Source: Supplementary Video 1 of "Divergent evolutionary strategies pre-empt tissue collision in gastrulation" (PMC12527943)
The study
The authors compare early embryos across the fly order (Diptera), using live imaging plus genetic and optogenetic perturbation, to ask how neighbouring tissues that move at the same time affect each other mechanically. One focus is the boundary between head and trunk, where a transient epithelial fold, the cephalic furrow, can form in some flies.

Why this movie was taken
It is a side-by-side comparison of unperturbed embryos. Top: Drosophila melanogaster, about 10–75% of egg length. Bottom: the midge Chironomus riparius, about 15–85%. Both are lateral views of a single z-slice, with a membrane marker (grey) outlining cells; the head is to the left. Coloured lines (yellow top, magenta bottom) mark the head–trunk boundary; cyan dots track cells flanking it. White boxes mark regions enlarged in a paper figure. Clocks are relative to gastrulation onset and differ: top −9 to 15 min (about 1 min per frame), bottom −12 to 24 min (about 1.5 min per frame). Scale bars: 20 µm top, 10 µm bottom.

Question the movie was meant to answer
How do cells at and around the head–trunk boundary behave around gastrulation onset in each species, and do the two species differ?

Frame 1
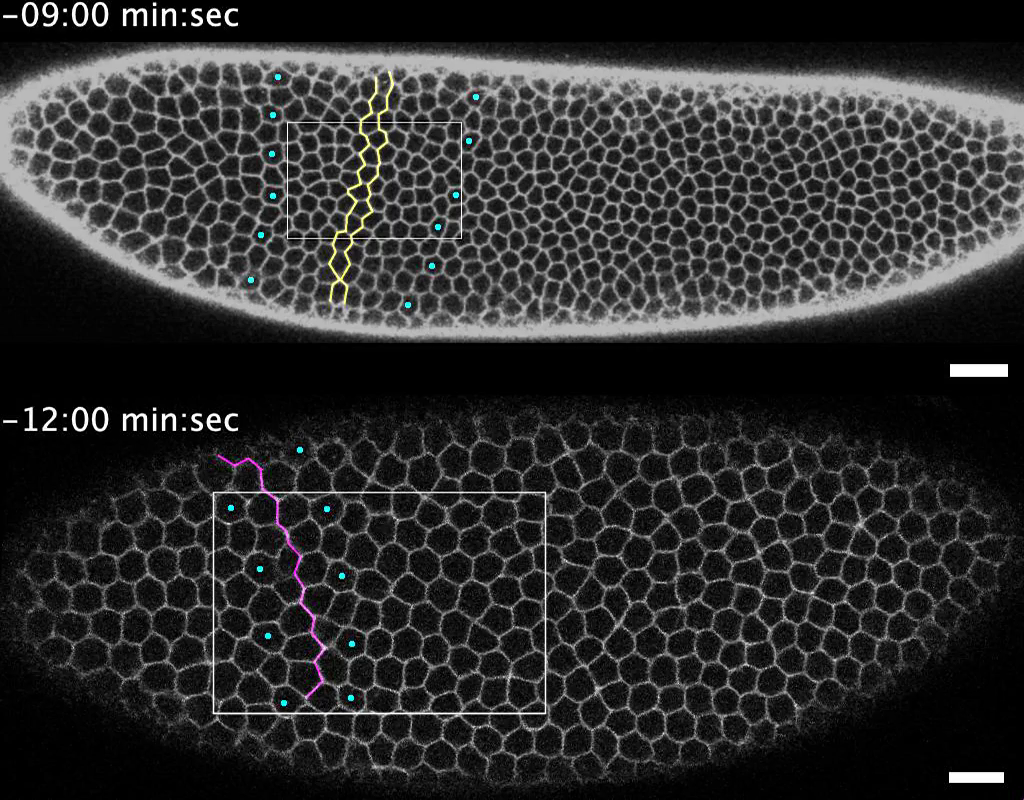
Each embryo is a blastoderm, a single epithelial sheet around a yolk core, formed when membranes grow inward between the nuclei of a syncytium. In Drosophila, other work shows that the head gap gene buttonhead and the pair-rule gene even-skipped overlap at the head–trunk boundary in a few rows of initiator cells, which shorten along their depth and pull inward to start the cephalic furrow (PMC12527948). Meanwhile, trunk cells begin intercalating to elongate the germband and head cells prepare to divide, so the boundary lies where two moving tissues could push on each other. The movie asks whether boundary cells actively fold in each species or do something else.

Both sheets are still flat and at rest. In Drosophila, the paired lines enclose roughly one column of cells, probably the future initiators, and these look no different from their neighbours; the tracked cells lie several rows away on either side. In Chironomus, a single line follows cell contacts, with tracked cells close by, and no furrow or gap interrupts the polygonal mosaic. Allowing for the scale bars, cells are about 7 µm wide in Drosophila and slightly smaller, about 6 µm, in the midge, whose much shorter embryo therefore has fewer cells along its axis.

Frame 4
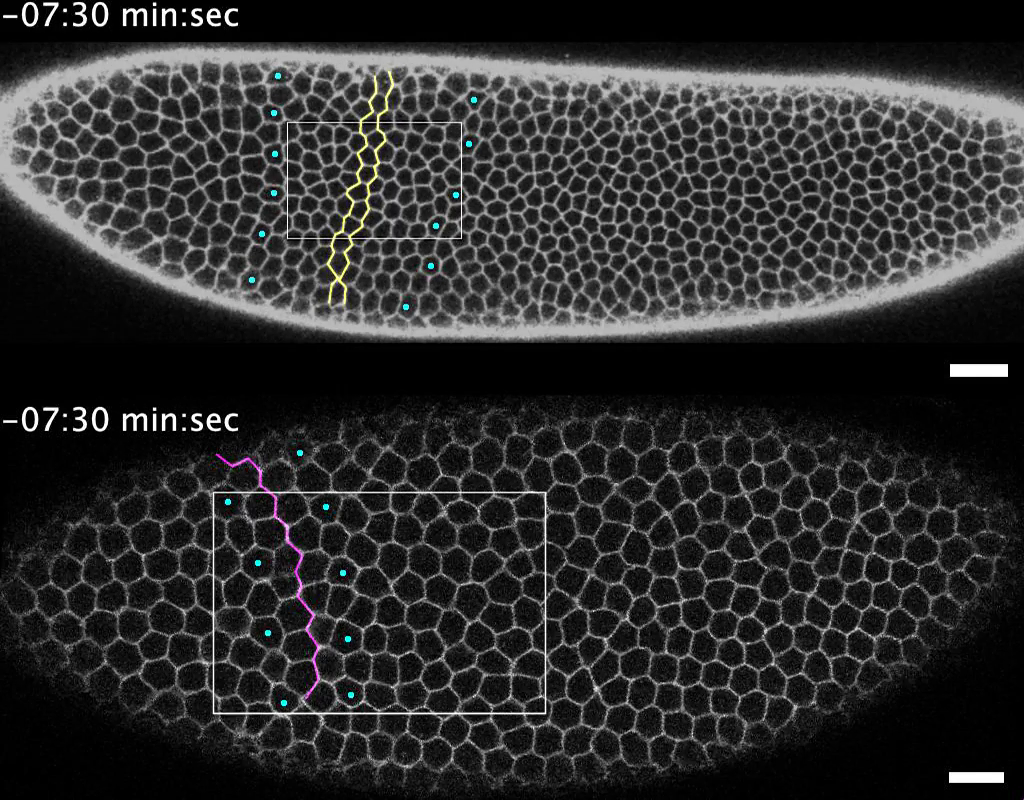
Both embryos are still in the quiet period before gastrulation, with no tissue-scale force yet strong enough to rearrange or bend the sheet. In Drosophila, over 1.5 minutes, the column between the boundary lines neither narrows nor dips, and the tracked cells on either side shift by less than about 1 µm. The Chironomus embryo covers 4.5 minutes, and its boundary cells keep the same neighbours; tracked head and trunk cells move by only about 1 µm, mostly in the same direction, so the sheet drifts slightly as a unit instead of being squeezed at the boundary.

Both sheets are probably finishing cellularisation, with membranes still deepening toward the yolk. A single slice cannot show that growth, nor any early shortening of the Drosophila initiators along their depth. The stillness therefore gives a baseline: the head–trunk boundary is marked by position, and probably by gene expression, before it differs visibly in shape in either species.

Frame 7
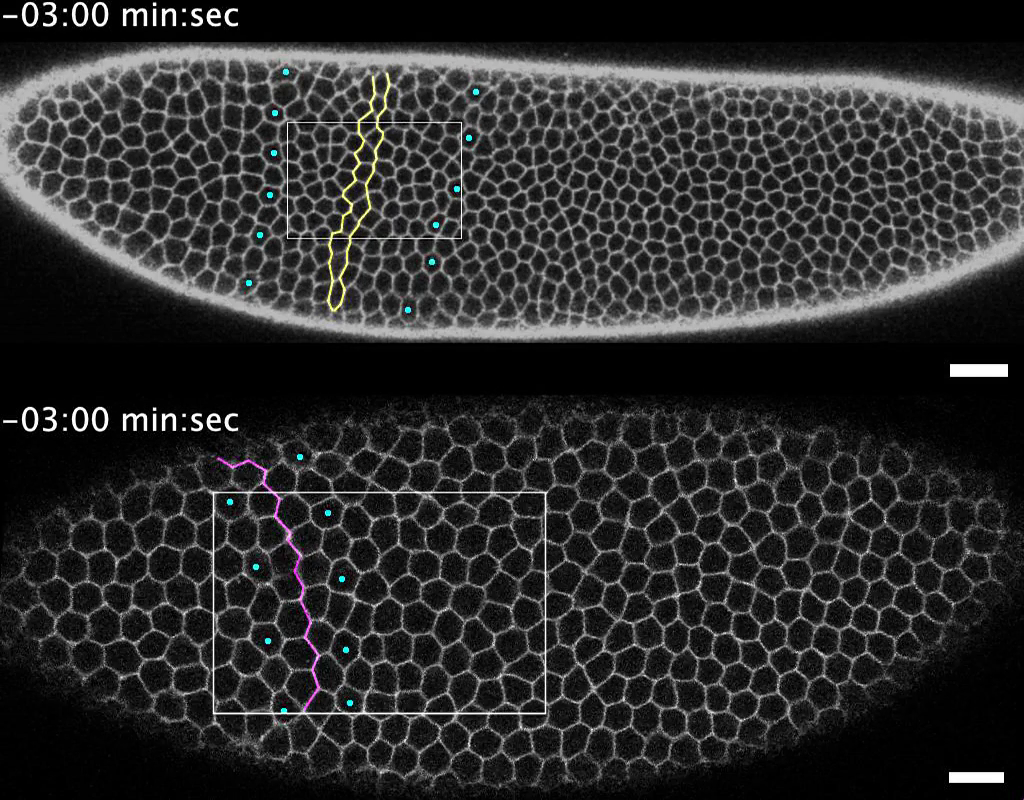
Neither embryo has begun to fold, but both sheets are starting to creep slightly within the plane. In Drosophila, dorsal trunk cells move about 2–3 µm toward the dorsal side while the most ventral tracked cells slip about 1 µm ventrally, so the lateral sheet spreads a little rather than simply rolling. Head–trunk spacing hardly changes, except that the most dorsal head cell creeps 2–3 µm trunkward. The column between the boundary lines stays about 5 µm wide, so the presumed initiators are not yet visibly pulling their neighbours in.

In Chironomus, most tracked head and trunk cells shift together by about 1–2 µm toward the ventral side, keeping their neighbours and the boundary's path. The sheet again moves as a unit, but it has turned round, because the fainter drift noted earlier was dorsal; the new motion is a little stronger in the ventral cells.

The cause is uncertain: late cellularisation, early ventral tension and slight embryo rotation all fit such small displacements, and the reversal shows that drift this small need not come from gastrulation. Three minutes before gastrulation onset, the boundary still moves with the tissue on either side in both species.

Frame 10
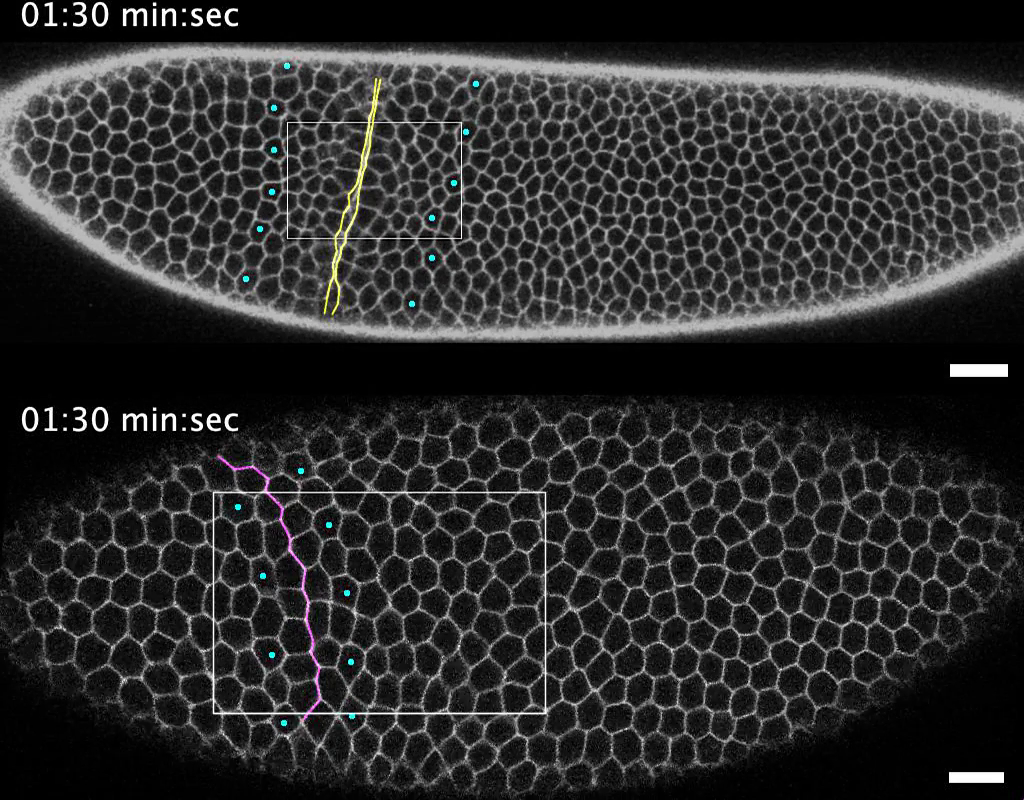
The Drosophila initiators have begun to form the cephalic furrow. They are giving up surface area and sinking below the imaged plane, so the column between the boundary lines closes from an average of about 5 µm to under 2 µm. It is still full width at -1:30 and partly narrowed at 0:00; at 1:30 less than 1 µm is left dorsally and dorsolaterally, against 2–3 µm mid-laterally and ventrally, which suggests a dorsolateral lead. The lines straighten and nearby membranes blur, as expected if these cells shorten along their depth and draw neighbours inward, probably through actomyosin. The flanking cells, rows away, converge by at most about 2 µm, and the most ventral pair even separates slightly, so folding is still local; their shared dorsal shift, now including ventral cells, may be slight rotation.

The Chironomus boundary does not fold. Its cells keep their contacts while tracked head and trunk cells move about 1–2.5 µm ventrally with little change in spacing, and its zigzag contacts begin to line up. The ventral movement is probably an early pull from ventral tissue, though midge mesoderm is known to ingress cell by cell, and only after the germband has started to extend (PMC5042651), so rotation remains possible. The species now differ: local inward movement at the Drosophila boundary, shared drift in the midge.

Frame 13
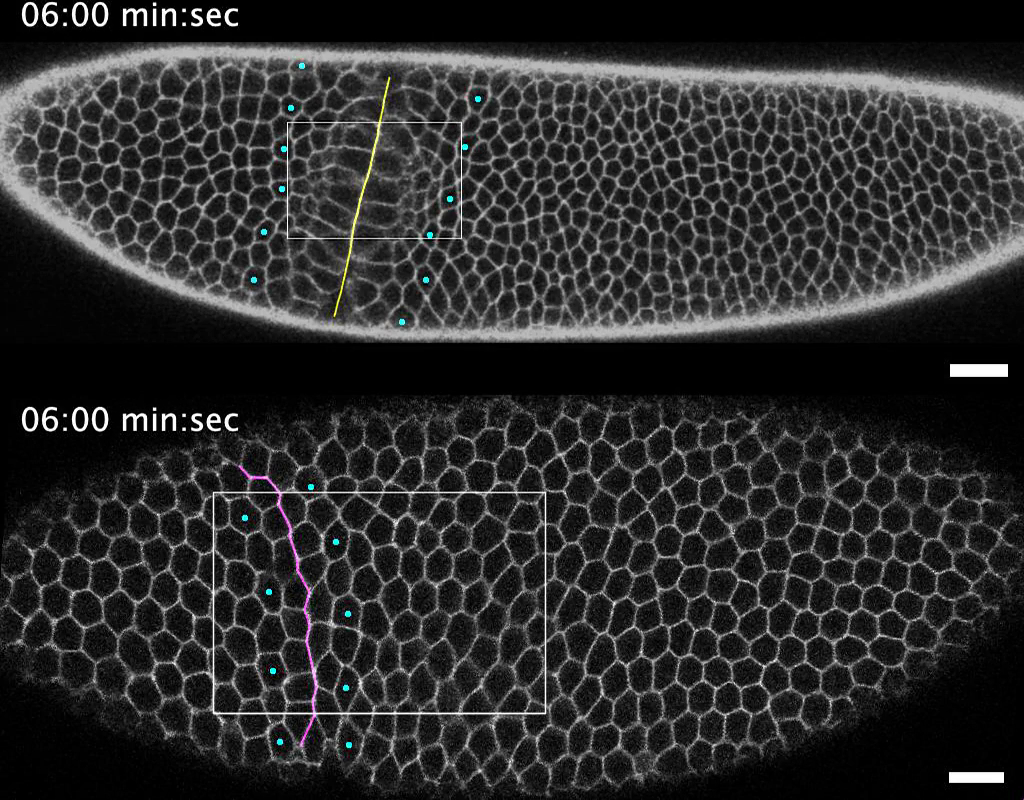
The Drosophila cephalic furrow now draws in cells beyond the initiators. The paired boundary lines have merged into one by 3:00, meaning the initiators have left the surface. From 4:30, several rows on each side become long toward the furrow, strongest mid-laterally; some of that length is probably tilt, since one slice cuts inclined cells obliquely. Flanking cells converge by about 3–6 µm, mostly through head cells moving trunkward. Tracked trunk cells also accelerate ventrally by 5–8 µm, reversing their earlier dorsal drift, while head cells hardly follow. Mesoderm invagination probably pulls the trunk ectoderm, and the furrow now separates tissues moving in different directions.

The Chironomus boundary still has no furrow. Its cells keep closed outlines while trunk cells slide ventrally by 3–5 µm, ahead of head cells at 2–3 µm, with head–trunk spacing shrinking by at most 1 µm. That uneven motion argues against rotation alone and suggests mild shear across an intact sheet, probably from ventral pulling. The boundary contacts have already straightened from a zigzag into a nearly smooth line by 3:00, while the trunk cells are only slightly elongated, so tension along the boundary is possible, although mild stretching would do the same.

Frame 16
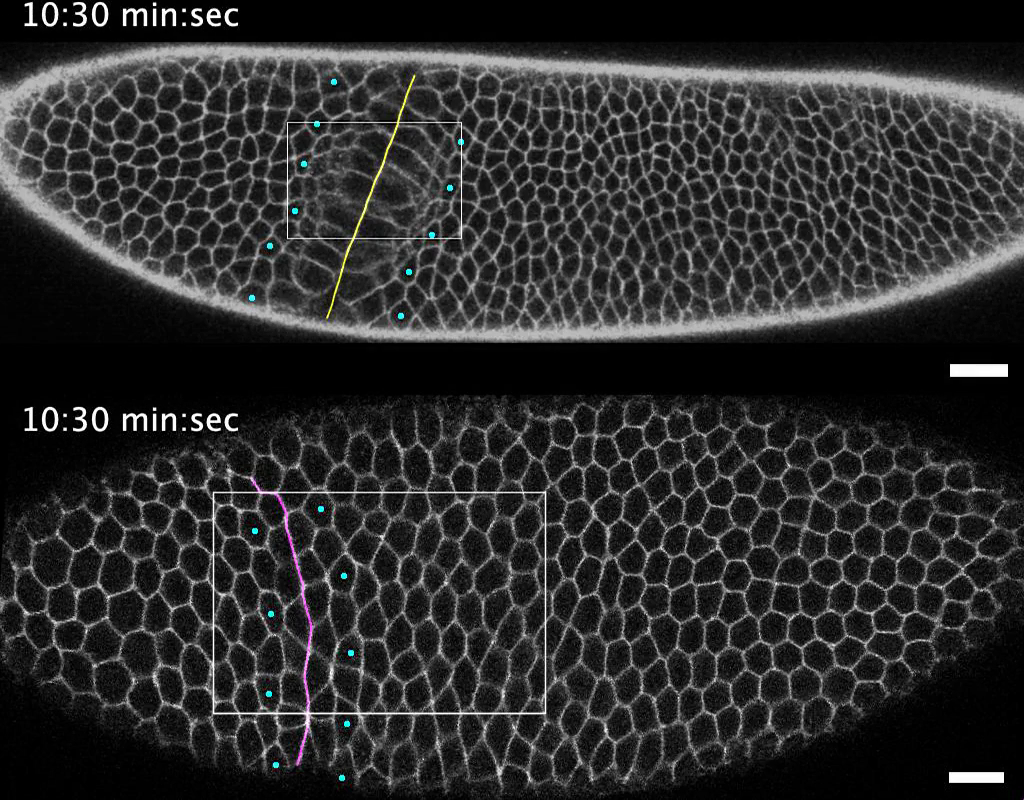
The Drosophila cephalic furrow is now consuming sheet from both sides. Flanking head and trunk cells converge by another 11–17 µm along the head–tail axis, and elongated cells slope into the cleft. Head cells move furthest trunkward dorsally, up to about 11 µm, while the furrow's dorsal end shifts trunkward and its line tilts. Trunk cells travel 12–15 µm ventrally and 5–9 µm headward, against 5–8 µm ventrally for head cells. Farther back, two patches of the dorsal trunk blur and sink out of the slice from 9:00, probably the dorsal transverse folds, and posterior cells stretch obliquely, a sign that the posterior tissue has begun to move. Mesoderm pull, furrow contraction and early germband extension probably combine here.

The Chironomus boundary stays at the surface. Trunk cells slide 4–7 µm ventrally against 2–4 µm in the head, without consistent shortening of head–trunk spacing, which strengthens the case for shear. Trunk cells behind the straightened boundary lengthen dorsoventrally, to roughly 1.35 times as tall as wide, suggesting stretching. Anterior head cells have grown by about a third in surface area, from 30 to 40 µm², and a few Drosophila head cells look larger too, possibly rounding for mitosis, but no division is visible.

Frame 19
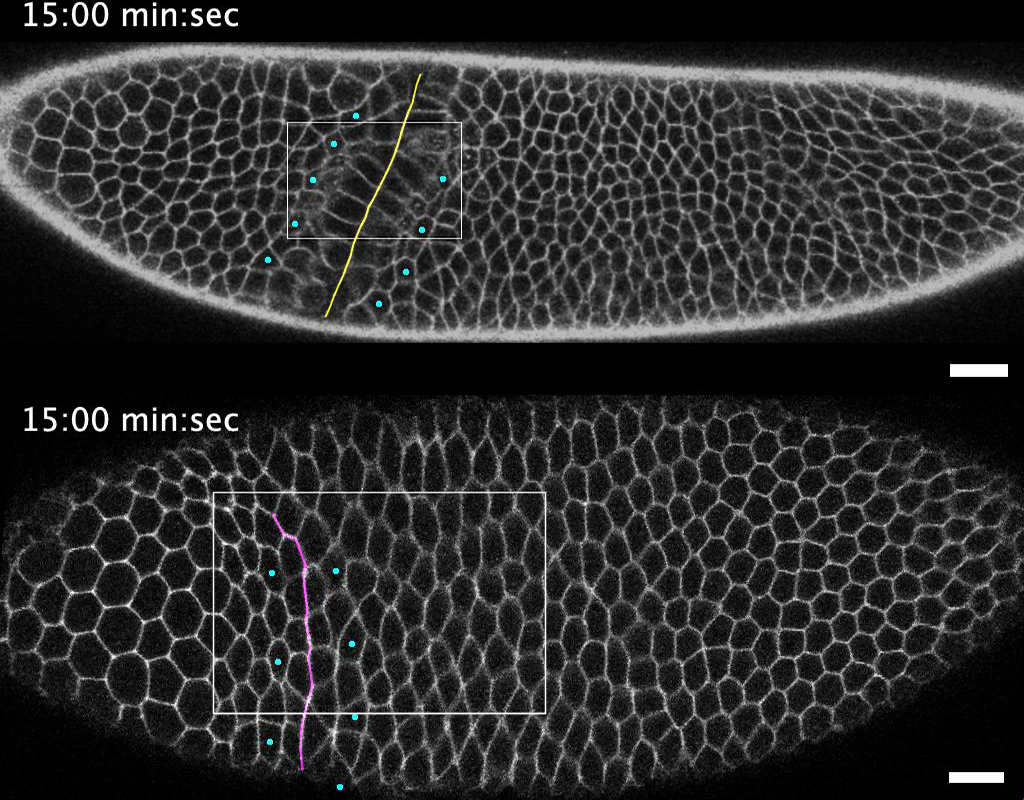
The Drosophila cephalic furrow keeps taking in cells while its line stays almost fixed. Paired head and trunk cells close in by another 10–15 µm along the head–tail axis, about as fast as before, and cells beside the line now appear long and steeply inclined into the cleft. Trunk rows supply most of this, moving 11–14 µm ventrally and 6–10 µm headward; head cells contribute mainly dorsally. Posterior trunk cells are now drawn out toward the tail, which fits early germband extension; that extension probably helps push the trunk forward, and the furrow takes up the tissue.

In Chironomus, the boundary remains unfolded although motion roughly doubles. Trunk cells slide 11–12 µm ventrally against 8–9 µm in the head, with spacing between cells facing each other across the boundary almost unchanged, so shear persists. Trunk cells lengthen further dorsoventrally, consistent with ventral pulling.

Anterior head cells have become distinctly larger and rounder, strikingly so in Chironomus, where they reach about 50 µm², while cells between them and the boundary shrink to about 25 µm² and look narrower. Mitotic rounding probably explains this, squeezing the intervening cells, but no division is visible yet.

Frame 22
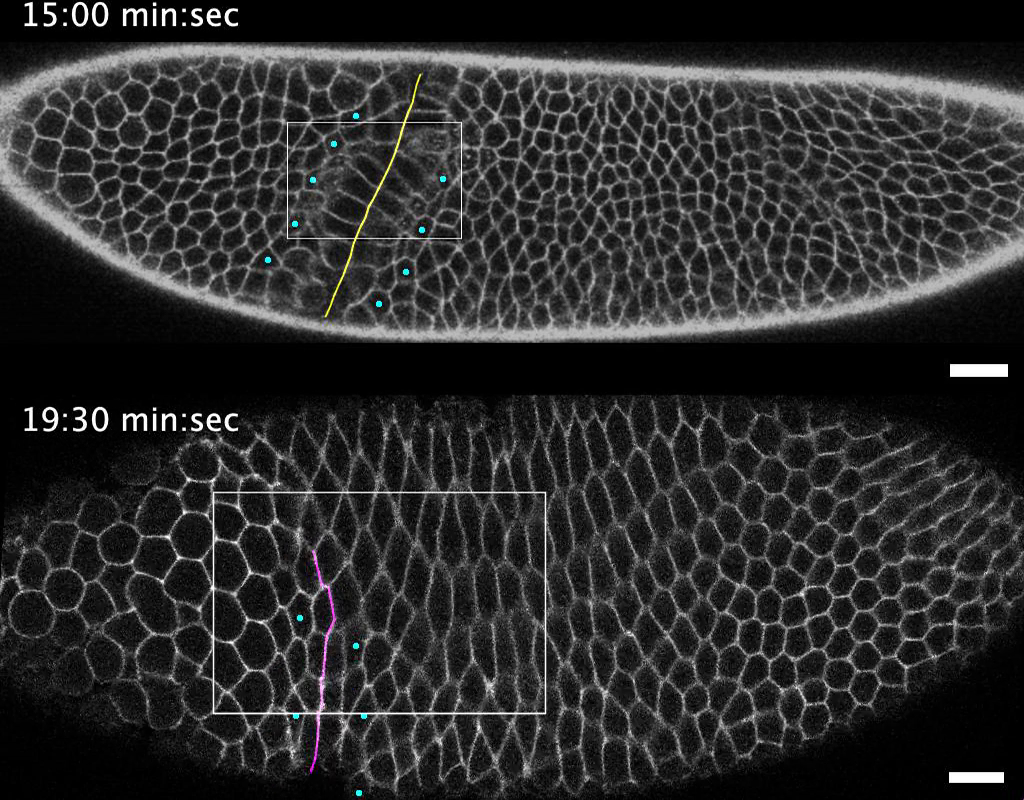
The Chironomus head cells have begun to divide while head and trunk slide past each other more strongly, still without opening a furrow. Large rounded cells in the anterior head give way to smaller outlines from about 18:00, at first mainly anterior and ventral. A companion movie of this same embryo marks divisions from 16:30, some perpendicular to the sheet, leaving one smaller profile at the surface, and others within it, leaving two. The wave of rounding runs ahead of division and now reaches almost to the boundary, leaving few narrow rows between. Gaps open between rounded cells farther forward.

Trunk cells move about 13–14 µm ventrally against 8–10 µm in the head, and trunk cells stretch into tall dorsoventral spindles. Head cells and the boundary also shift about 2–5 µm trunkward, most dorsally. Spacing across the boundary shrinks by only about 1 µm, mainly on the head side, where one tracked cell now lies about 4 µm from the boundary instead of 5.5 µm. Expanding head cells probably push on this strip while the trunk supplies ventral pull; divisions that leave one daughter below the surface could limit the push.

Posterior-dorsal cells elongate obliquely from 16:30, perhaps stretched by early posterior gastrulation movements. The Drosophila sequence ended at 15:00.

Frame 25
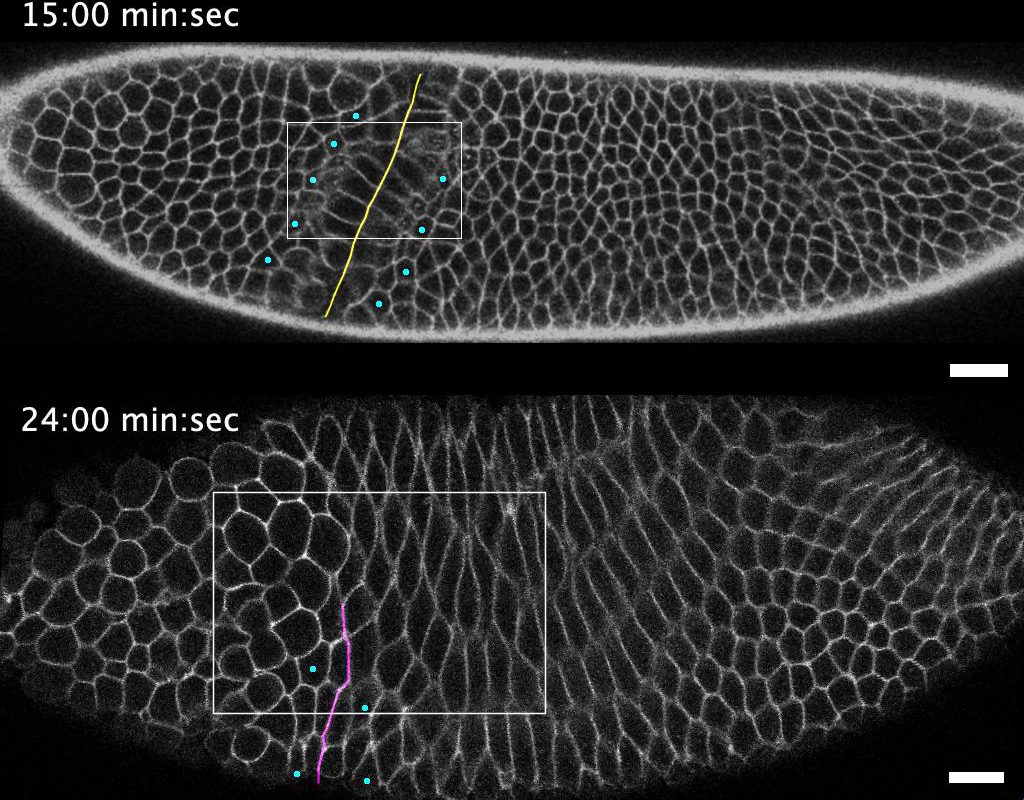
The Chironomus boundary reaches the end of the record without folding, still carried ventrally as part of a continuous sheet, while division sweeps toward it through the head. Trunk cells slide another 11–12 µm against 9–11 µm in the head, so shear persists but weakens. Cells facing each other across the boundary come little or no closer, which argues against compression steadily building there. Trunk cells draw out into narrower spindles, consistent with sustained ventral pull, and oblique elongation spreads among posterior-dorsal cells.

Large rounded head cells now directly abut elongated trunk cells dorsally, and the boundary's dorsal end has shifted about 5 µm trunkward, as if pushed. Most anterior head cells are now smaller, about 38 instead of 50 µm², and at 24:00 notched, dumbbell-shaped outlines and paired small cells appear a few cells from the boundary, as expected of division within the sheet. The companion movie of this embryo marks both classes: within-sheet divisions dominate on the boundary side, and divisions perpendicular to the sheet lie mostly farther forward and dorsally. Because each of the latter keeps one daughter at the surface, they could relieve crowding. Division is not over, since large undivided cells still line the boundary.

Drosophila stays frozen at 15:00, its furrow still open to incoming cells, so these later minutes have no matched comparison.

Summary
Two blastoderm sheets carried head–trunk motion differently. Before gastrulation both were flat, with boundary cells shaped like their neighbours. In *Drosophila*, the initiator column narrowed from about 0:00 to 1:30, fastest dorsolaterally, and left the surface by 3:00. The cephalic furrow then drew in neighbouring rows, which became long and inclined into the cleft, and the head–trunk pairs that could be followed closed from about 58–68 µm to 36–42 µm across the furrow by 15:00. This fits initiator contraction starting an infolding later helped by trunk movement, though force was not measured.

In *Chironomus*, boundary cells stayed at the surface to 24:00 while trunk cells slid ventrally past head cells and stretched into dorsoventral spindles. Mesoderm internalisation may pull them, but in this midge it is ingressive and starts after germband extension begins (PMC5042651), so the early drift may have another cause. Head cells enlarged from about 30 to 50 µm², reached the boundary after 15:00 and divided from about 16:30 onward. Cells facing each other across the boundary came only slightly closer, from about 14 to 11–12 µm, mostly because the head-side strip narrowed. Pushing head cells and narrowing boundary cells could both explain this.

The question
The species differ clearly. *Drosophila* boundary cells fold inward early and locally, then take up tissue from both sides (1:30, 6:00 and 15:00). *Chironomus* boundary cells remain in an unbroken surface sheet, with shear and modest local shortening instead of a furrow (6:00, 15:00 and 24:00).

The movie therefore answers the comparison of surface behaviour clearly, but mechanism only partly. One slice cannot show initiator shortening, furrow depth or daughters displaced along depth, and there is one embryo per species. Without perturbation, it cannot show whether *Chironomus* lacks compression, or relieves it otherwise, or what the *Drosophila* furrow protects against. Other work on *Drosophila* finds that mitotic domains and germband extension compress this boundary and that the furrow absorbs the stress (PMC12527948).

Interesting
First, *Chironomus* head cells round up and divide in a wave from the anterior toward the boundary. A companion movie of the same embryo marks divisions both within the sheet, mostly toward the boundary, and perpendicular to it, mostly farther forward. Perpendicular divisions keep only one daughter at the surface, so they could remove area and substitute for a fold. That orientations are mixed is well supported; that they relieve compression is a guess. Compare surface area before and after each class of division, then reorient or block divisions and look for buckling.

Second, trunk slips ventrally past head in both species: original partners became offset by an extra 15–21 µm in *Drosophila* by 15:00, and about 20 µm in the dorsal *Chironomus* pair by 24:00. Shear may be a shared load independent of folding. I am fairly confident of the motion, less of its cause. Block mesoderm internalisation in each species and remeasure.

Third, the *Chironomus* boundary straightens by about 3:00, before trunk cells are strongly stretched. This could reflect a weak actomyosin cable that does not fold, or passive stretch; confidence is low. Image myosin and compare recoil after laser cuts at and away from the boundary.

